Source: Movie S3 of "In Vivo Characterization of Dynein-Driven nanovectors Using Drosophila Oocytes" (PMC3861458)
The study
The authors inject 100 nm fluorescent polystyrene beads (fluospheres, FS) into living Drosophila oocytes and film them. The beads carry different peptides on a polyethylene glycol (PEG) spacer, to test whether peptides containing a binding motif for the dynein light chain LC8 can act as linkers between a cargo and the motor.

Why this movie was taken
It is an internal control for the injection procedure, with two kinds of bead injected together (1:1) into the same oocyte. Red: FS-PEG-DIC, beads carrying a peptide from dynein intermediate chain. Green: FS-PEG-OMe, control beads with PEG and no peptide. The oocyte is from the strain given as W118; no nuclear or microtubule marker is mentioned. Single panel, both colours overlaid. One image every 5 min; the printed clock (hh:mm) runs from 00:30 to 02:00, and the paper says filming starts about 30 min after injection. Scale bar 25 µm. In the paper's figures dorsal is up and posterior right; this is not stated for the movies.

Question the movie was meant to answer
How is each of the two bead types distributed in the same oocyte, and does this change over time?

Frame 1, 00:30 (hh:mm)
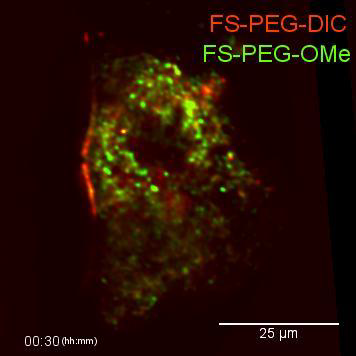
A Drosophila oocyte is a single large cell, fed by nurse cells at its anterior and wrapped in follicle cells. In mid-oogenesis, other work shows a biased microtubule network, with most microtubules growing from the anterior and lateral cortex (PMC4943857). Dynein walks toward minus ends and helps localise cargoes such as bicoid and gurken mRNAs. LC8 is a dimeric dynein light chain that binds a short motif in dynein intermediate chain; whether it can also bridge motor and cargo is the question here. FS-PEG-DIC beads offer that motif, whereas FS-PEG-OMe beads share the same cytoplasm and injection but lack a peptide.

About 30 minutes after injection, the two populations already differ. DIC beads form a thin band, roughly 17 µm long and broken by a small gap, against one cortical edge, where OMe beads are almost absent. That edge is probably the anterior face, if the paper's orientation applies. OMe beads remain in cytoplasmic clumps, mixed with many DIC beads, so sorting is partial; DIC beads also gather in a patch on the lateral side, about 25 µm behind the band. Beads surround a poorly labelled region about 10 µm across, possibly the nucleus or another excluding compartment. The cortical enrichment fits dynein-driven delivery, but its formation was not filmed, and peptide-dependent cortical binding could also produce it.

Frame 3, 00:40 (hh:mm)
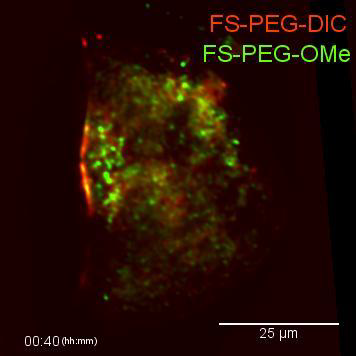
The oocyte keeps its DIC-bead band at the same cortical edge and adds to it while the bead-filled cytoplasm alongside rearranges within minutes. The band's displayed signal roughly doubles in ten minutes, and its gap begins to fill, while DIC signal in the interior as a whole stays level. Dynein delivery or direct binding of newly arriving beads would both do this; a small shift in focus at the edge could contribute. The brightest stretches take on a hue that suggests overlap with OMe, but dense DIC signal alone is drawn that way in this study's DIC-only movie, so it is no evidence that control beads have reached the cortex. OMe clumps near this edge remain mostly just inside it, and the DIC patch on the lateral side also persists.

Clumps deeper in the cytoplasm cannot be followed individually at 5-minute intervals, but their pattern changes for both bead types, probably through slow cytoplasmic streaming plus focal drift. Diffuse bead signal now occupies much of the formerly dark central region, which weakens the earlier suggestion that it was the nucleus.

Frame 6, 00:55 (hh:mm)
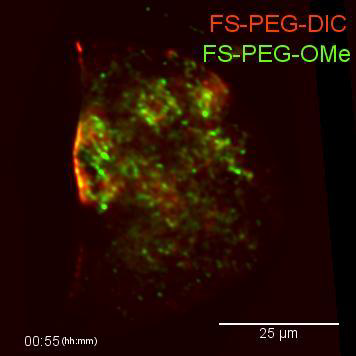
The oocyte goes on loading its cortical DIC band while the neighbouring OMe beads stay mostly in the cytoplasm, so the difference between the two bead types grows. The band, earlier two segments meeting at a kink, is now nearly continuous, and its displayed signal is about three times that at 00:30 without a comparable rise in the interior. More DIC beads therefore probably reach this edge, by dynein transport or capture, though a gradual focus change cannot be excluded. Fainter DIC signal marks the same edge beyond both ends, clearest as a short streak at the upper corner, which has brightened. This whole edge, corners included, has moved outward by 1–1.5 µm since 00:40, whereas the lateral DIC patch barely moves; the band therefore travels with the cell surface, as expected if its beads are anchored or bound there.

OMe clumps line up about 5 µm inside the band, with bead-poor pockets between. Deeper, both bead types keep rearranging, probably by streaming. A ring of OMe clumps about 9 µm across, with DIC signal inside, has just appeared; it may surround an organelle or be chance clustering.

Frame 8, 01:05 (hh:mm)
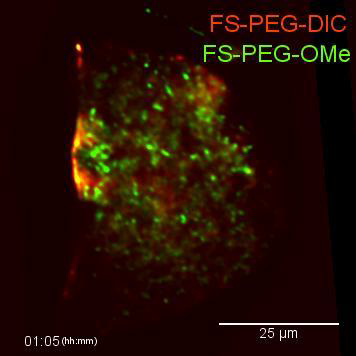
The oocyte goes on retaining DIC beads at the cortex while its interior keeps mixing. The band stays on the same edge and is now thickening inward: DIC signal fills most of the lower bead-poor pocket that was still dark at 00:55, reaching 2–4 µm into the cytoplasm, and the band's total signal is still rising. More DIC beads are probably collecting behind the cortex, although a tilted cell surface could look similar. OMe beads still cluster mainly just inside the band. The DIC streak at the upper corner also persists, longer and with a brighter spot.

Deeper, the ring of OMe clumps had dispersed within five minutes, so it was probably a passing cluster rather than the outline of a stable organelle. Several OMe clumps now look elongated, in differing directions, perhaps smeared by local streaming during image capture, though elongated aggregates are possible. The lateral DIC patch stays put while neighbouring OMe clumps rearrange, suggesting that DIC beads are retained there too.

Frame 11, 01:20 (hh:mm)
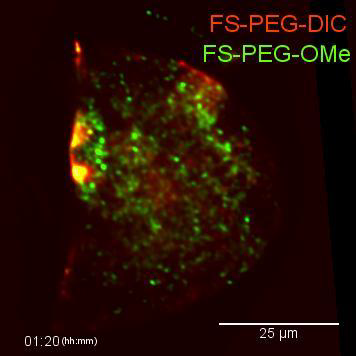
The oocyte is gathering its cortical DIC beads into denser deposits. The lower half of the band, a tapering wedge at 01:05, has compacted by 01:15 into a bright mass about 4 µm across, and it remains so. DIC signal retreats from the band's lower end as the mass forms, and the band's total signal, rising until 01:10, now levels off. Existing beads are therefore probably coalescing, by minus-end clustering, aggregation or local flow, although saturation could hide some fresh delivery. Because the change is local and lasts, a simple focus shift explains it less well. The mass is bright enough that DIC signal alone could account for its mixed hue, so whether it traps any OMe beads cannot be told.

Most OMe clumps here instead form an arc about 6 µm inside the edge, perhaps held back by crowded or organelle-rich cytoplasm. The lateral DIC patch now has a thin cortical rim about 12 µm long, so cortical retention is not confined to one side. That fits the known spread of minus ends along the anterior and lateral cortex (PMC4943857). OMe clumps deeper in are mostly round again, favouring motion smear over elongated aggregates.

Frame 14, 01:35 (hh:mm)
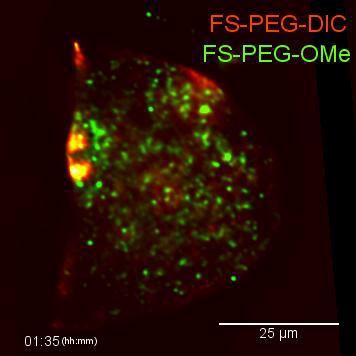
The oocyte now packs the upper half of its cortical DIC band as it earlier packed the lower half. Between 01:20 and 01:35 the tapered upper deposit shortens, its dense part from about 5 to 3.5 µm, and becomes a blunt mass whose far end retreats toward the lower mass. The bead-poor gap between the two masses narrows from about 3.5 to 2 µm, and the cell edge there bulges slightly further outward. Total signal in the band stays about level meanwhile. This repeat supports coalescence of beads already at the cortex, perhaps by minus-end clustering or local flow, though the masses are too bright to show whether they trap OMe beads.

One OMe clump near the lateral DIC patch also becomes bright and compact by 01:25 and persists. Control beads can therefore aggregate too, so clumping alone does not show peptide-dependent transport; cortical position remains the better distinction. At that patch the DIC rim looks thicker, with most OMe clumps inside it, though focus could contribute. Deeper, OMe clumps keep rearranging around a faint, persistent DIC haze, so some DIC beads probably remain away from the cortex.

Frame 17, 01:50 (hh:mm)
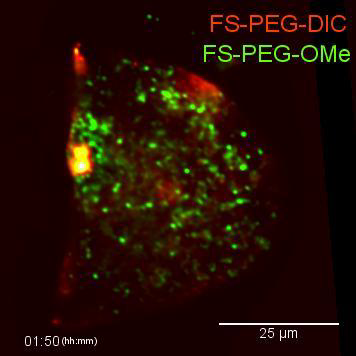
The oocyte draws its two cortical DIC deposits together into one mass still at the cell edge. The gap narrows from 01:35, is almost closed by 01:45 and has gone by 01:50, while the pair's combined length falls from about 10 to 6.5 µm. Both outer ends retreat, the upper one more, so the beads converge on a shared site, which fits pulling toward focused minus ends, local cortical flow, or sticky beads adhering. A thin DIC line remains on the cortex above, so not all beads join in. OMe clumps occupy the space left there and mostly stay outside the mass, whose own OMe content still cannot be read. At the upper corner, the DIC streak has also brightened and extends further along the edge.

At the lateral patch, the DIC zone is broader and brighter, and OMe clumps lie more clearly inside it. The compact OMe clump noted there is no longer recognisable, so it was less stable than I suggested. Centrally, the DIC haze condenses into a spot about 5 µm across that stays put while OMe clumps rearrange, perhaps held by an organelle.

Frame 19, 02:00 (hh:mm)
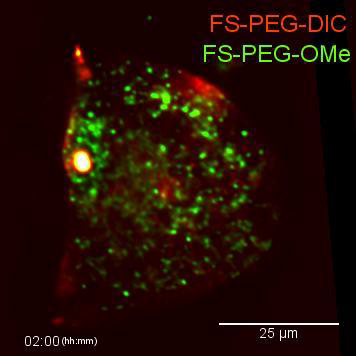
The oocyte finishes fusing its cortical DIC deposits: the two-lobed mass becomes a single smooth oval by 02:00, shortening from about 6.5 to 5 µm. Rounding suggests a cohesive aggregate, though pulling toward focused minus ends could also compact it. Its centre now saturates the display, as very dense DIC signal alone can, so its OMe content cannot be judged; many OMe clumps still surround it.

The cell edge bows outward by about another half micron while the mass stays put, leaving a thin DIC rim outside it. This qualifies the earlier idea that the beads travel with the surface: a thin layer still does, but the bulk mass now seems held just beneath the cortex.

The lateral DIC patch persists against its edge, with OMe clumps inside, and the central DIC spot tightens to about 4 µm and brightens while OMe clumps rearrange. Over 90 minutes, then, DIC beads stay cortically enriched and become more concentrated, whereas OMe beads remain mostly cytoplasmic. This supports a peptide-dependent difference, but does not by itself separate dynein transport from binding or aggregation.

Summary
A Drosophila oocyte carries cargo through a shared cytoplasm in which dynein moves toward microtubule minus ends; other work places these mainly along the anterior and lateral cortex (PMC4943857). By 00:30 the oocyte already holds DIC beads in a cortical band about 17 µm long, on the anterior face if the paper's orientation applies, while OMe beads stay mainly in interior clumps. From 00:30 to about 01:10 the band fills its gap, thickens and gains several-fold in displayed signal as interior clumps rearrange, probably by slow streaming. From about 01:15 its total signal levels off and its beads condense into two deposits, which merge by 01:50 and round up into one 5 µm oval by 02:00, leaving a thin cortical DIC rim. A second DIC zone persists and strengthens at the lateral cortex, smaller deposits mark the anterior corners, and a central DIC spot tightens late. OMe beads stay spread through the cytoplasm as discrete clumps. Continued dynein delivery, cortical binding and aggregation could each contribute; no motor or microtubule was imaged.

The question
The movie answers the distribution question clearly, with partial sorting. DIC beads are enriched at the cortex, chiefly the probable anterior face and the lateral patch, though much DIC signal stays spread through the interior. OMe beads are mostly cytoplasmic, often just inside DIC deposits (00:30, 00:55). Over time, the cortical DIC beads accumulate and then concentrate (01:20, 01:35, 02:00), whereas OMe clumps move without forming a comparable cortical layer. The study's single-bead movies agree: DIC beads alone line the anterior face, and OMe beads alone stay in interior clumps. Because both beads share one injection, injection differences alone cannot easily explain this. The bright masses reveal nothing about OMe: dense DIC signal alone takes the same mixed and finally white hue. Initial sorting preceded filming, and the mechanism remains unresolved here. This is one oocyte.

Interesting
First, the oocyte condenses a cortical band into one rounded mass (01:15–02:00). The event is clear; its cause is not. Minus-end focusing, cortical flow or bead stickiness could explain it. In the study's colcemid movie, DIC beads stay scattered in clumps without an anterior band, so microtubules are probably needed for the band; whether they also drive the condensation is untested. Adding colcemid after the band has formed, or injecting an LC8-binding-dead DIC peptide, would separate these. In the DIC movie with a nuclear marker, beads pile up where the nucleus meets the anterior face; no nucleus is marked here, so that test is missing.

Second, the oocyte keeps a DIC zone at the lateral cortex throughout, which a purely anterior destination does not predict but lateral minus ends could explain. Another LC8-binding peptide in the study (WTY-2) also leaves a dorsolateral streak. Peptide-specific binding or the injection site remain possible. I am confident of its persistence, but not its meaning. Varying the injection site and labelling minus ends (for example, with Patronin) would test this.

Third, the whole probable anterior face moves outward by about 2–4 µm between 00:30 and 02:00, corners included, and only about a micron of this is extra bulging at the band, mostly after 01:20. This could reflect oocyte growth, pressure from the nurse cells, local cortical weakening or drift; the local bulge is only moderately sure. Membrane and actin labels in uninjected, OMe-only and DIC-only oocytes would show whether the beads cause it.

